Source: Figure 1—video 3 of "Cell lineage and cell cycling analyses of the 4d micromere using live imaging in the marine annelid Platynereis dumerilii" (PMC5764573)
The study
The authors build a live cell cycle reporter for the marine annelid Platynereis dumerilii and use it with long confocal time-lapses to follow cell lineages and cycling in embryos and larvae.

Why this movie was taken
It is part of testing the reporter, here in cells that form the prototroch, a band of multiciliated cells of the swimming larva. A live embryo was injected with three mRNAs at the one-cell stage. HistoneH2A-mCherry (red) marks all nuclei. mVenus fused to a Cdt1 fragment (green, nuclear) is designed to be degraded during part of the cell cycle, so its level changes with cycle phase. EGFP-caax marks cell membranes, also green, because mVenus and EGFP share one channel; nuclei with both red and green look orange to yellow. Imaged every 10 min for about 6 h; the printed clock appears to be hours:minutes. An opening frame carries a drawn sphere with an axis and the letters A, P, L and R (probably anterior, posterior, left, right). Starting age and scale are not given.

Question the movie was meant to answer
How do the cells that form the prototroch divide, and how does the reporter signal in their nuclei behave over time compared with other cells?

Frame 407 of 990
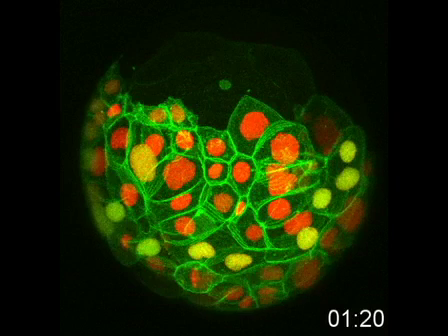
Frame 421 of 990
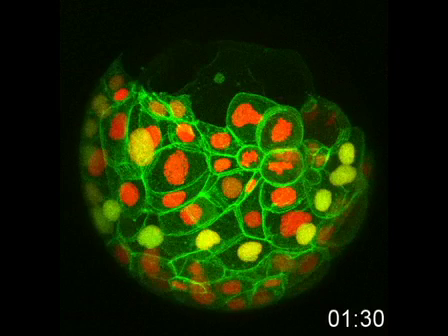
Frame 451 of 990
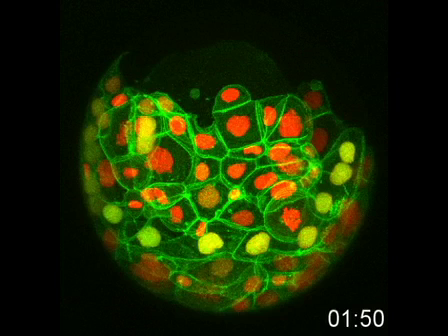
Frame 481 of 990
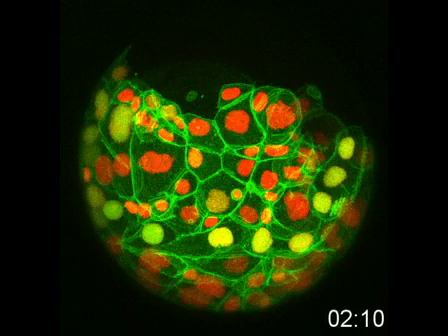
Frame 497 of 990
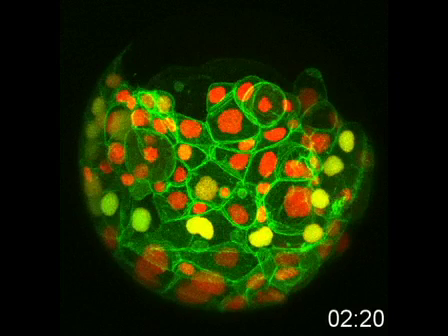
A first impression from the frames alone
A giant central cell apparently stops dividing right after a mitosis near 01:10, without joining the belt. A rounded cell with compact chromatin at 01:10 gives way at the same place to a broad interphase nucleus at 01:20. That nucleus then builds mVenus without the clearing seen in cycling neighbours and becomes scalloped and granular. It shows no condensation through 05:50, about 4.5 hours, while adjacent cells divide several times. If the link at 01:10 is right, it passed straight from mitosis into a long gap phase, favouring G1/G0 over G2; an S phase shorter than the frame interval remains possible. Its large, coarse nucleus and wide cytoplasm suggest an early differentiating larval cell, perhaps glandular, ciliated or neural (inference).

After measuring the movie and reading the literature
A large-nucleus cell stops dividing beside the prototroch
In one live worm embryo, one cell near the forming swimming belt is born at a division at about 1 h 10 min and then shows no further division for 4.5 hours, while its nucleus enlarges and first gains, then partly loses, a cell-cycle reporter.

What could not be tested comes first: the movie gives no DNA content, EdU label or cell identity, so whether this cell is in G1/G0 is not shown. What is shown is one cell, in one embryo, that divides and then does not divide again for 4.5 hours.

A metaphase at 00:00 leaves a daughter that clears the Cdt1 reporter by 00:40. By 01:10 its nucleus has been replaced by two rounded neighbours with compact chromatin. The lower neighbour becomes the giant. Its nucleus grows from 126 to 270 px in ten minutes and later to about 500 px. Nuclear green climbs from no excess over cytoplasm at 01:10 to +134 grey levels at 03:00, with no clearing seen. The nucleus is never condensed in 28 of 28 time points. The same measurement catches clearing in the mother. Between 02:10 and 03:20 no neighbour within 60 px (0 of 9-16 at each of eight time points) has an equal green/red ratio.

Several results go against a simple exit story. Green falls by about 29% after 03:20. By 05:50 the giant is at the neighbour median, with 10 of 21 neighbours equal or higher. One belt nucleus falls as much, but two other controls do not clearly do so. The reader's "builds mVenus" therefore holds for the first two hours, and a slow S phase is not excluded. In the paper's calibration, 51 of 58 EdU-positive nuclei still carried mVenus, and the reporter returns in late G2. The giant's nucleus also outgrows its mother's. G1/G0 is my best guess at about 0.55.

The sister keeps reporter and does not divide in 22 of 22 time points up to 04:50. Its cell then looks rounded and is lost, so I do not claim that it exits.

The cell does not join the belt: its distance is 37 px at 02:10 and 47-71 px at the end. The authors' axis calls the facing pole anterior, yet the dark cap could be macromeres, so its side of the belt and its fate are open.

The source text, Figs. 1, 2 and 7, Fig. 1-supplement 2 and the reporting form do not mention it. They give the principle that exited cells retain mVenus. The nearest paper, the episphere lineage, lists many cells with last divisions at 7-10 hpf. An early-pausing larval cell is thus expected. What is left as new is one unannotated example with an unusually large nucleus.

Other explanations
1. S phase missed between frames, then long G2 (about 0.2). For: green at 01:20 is only just above cytoplasm; the paper's cycling cell 'b' kept reporter only about 8 min; the reporter returns in late G2; the nucleus outgrows its mother's. Against: green rises at once, whereas the mother stayed dark for tens of minutes.

2. Slow S phase or endoreplication (about 0.2). For: area reaches about 500 px against 366 px in the mother; green falls after 03:20; 51 of 58 EdU-positive nuclei in the paper's 12 hpf pulse also carried mVenus, so reporter presence does not exclude S phase. Against: reporter never clears to cytoplasmic level; belt nucleus R1 falls as much; flattening or swelling also enlarges area. Red in a contrast-scaled projection is not DNA content.

3. A different cell at 01:10 (about 0.07). For: 10-min steps, projection. Against: mother, daughters and neighbours are all accounted for.

4. A late or accessory prototroch cell (about 0.07). Against: it does not approach the belt and shows no visible cilia.

5. Display, bleaching or bleed-through (<0.03 for the lack of division). The red channel alone shows no condensation. It may contribute to the late green fall.

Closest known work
Nearest: PMC6805352 (opened), the Platynereis episphere lineage. Same: many early-born cells stop dividing with invariant lineage, including, at about 7-10 hpf, head-kidney cells 1c/1d-11221, dorsally migrating 1d-1222, accessory prototroch 1m-1212, ampullary cells and the "large dorsal apical cell"; rosette cell 1b-111 has a large nucleus with low marker signal and did not divide in 3 of 6 embryos. Different: no cell-cycle reporter in the passages read. Left as new: only the reporter time course and nuclear enlargement of one unidentified cell.

PMC5764573 (opened; source): reporter retention in exited prototroch, paratroch and germ-cell precursors. Same principle, different cells.

PMC3348064 (not opened; abstract snippet): primordial germ cells incorporate EdU only at 6-8 hpf. Same early quiescence, different cells.

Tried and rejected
- Red signal as a DNA proxy: rejected, contrast-scaled projection and saturated sister.
- Treating the late green fall as shared by all belt cells: withdrawn. R1 falls as much, R4 and L1 do not clearly.
- Claiming both sisters exit the cycle: narrowed. The sister is lost from 05:00 and its cell looks rounded at 04:40.
- Matching to rosette cell 1b-111: not supported. Fig1-video1 (from about 6:30 hpf) already has a large mVenus-rich nucleus in a central green cluster; the present cell is born beside the belt, after belt cells have formed.
- Automatic tracks: R2 dropped; R4 failed at one sampled step. Fig1-video1 segmentation missed or merged at 3 of 14 frames.
- Side of the belt: the authors' axis points A towards the viewer, but the dark cap resembles uncovered macromeres (my inference). "Anterior" rests on the label alone.

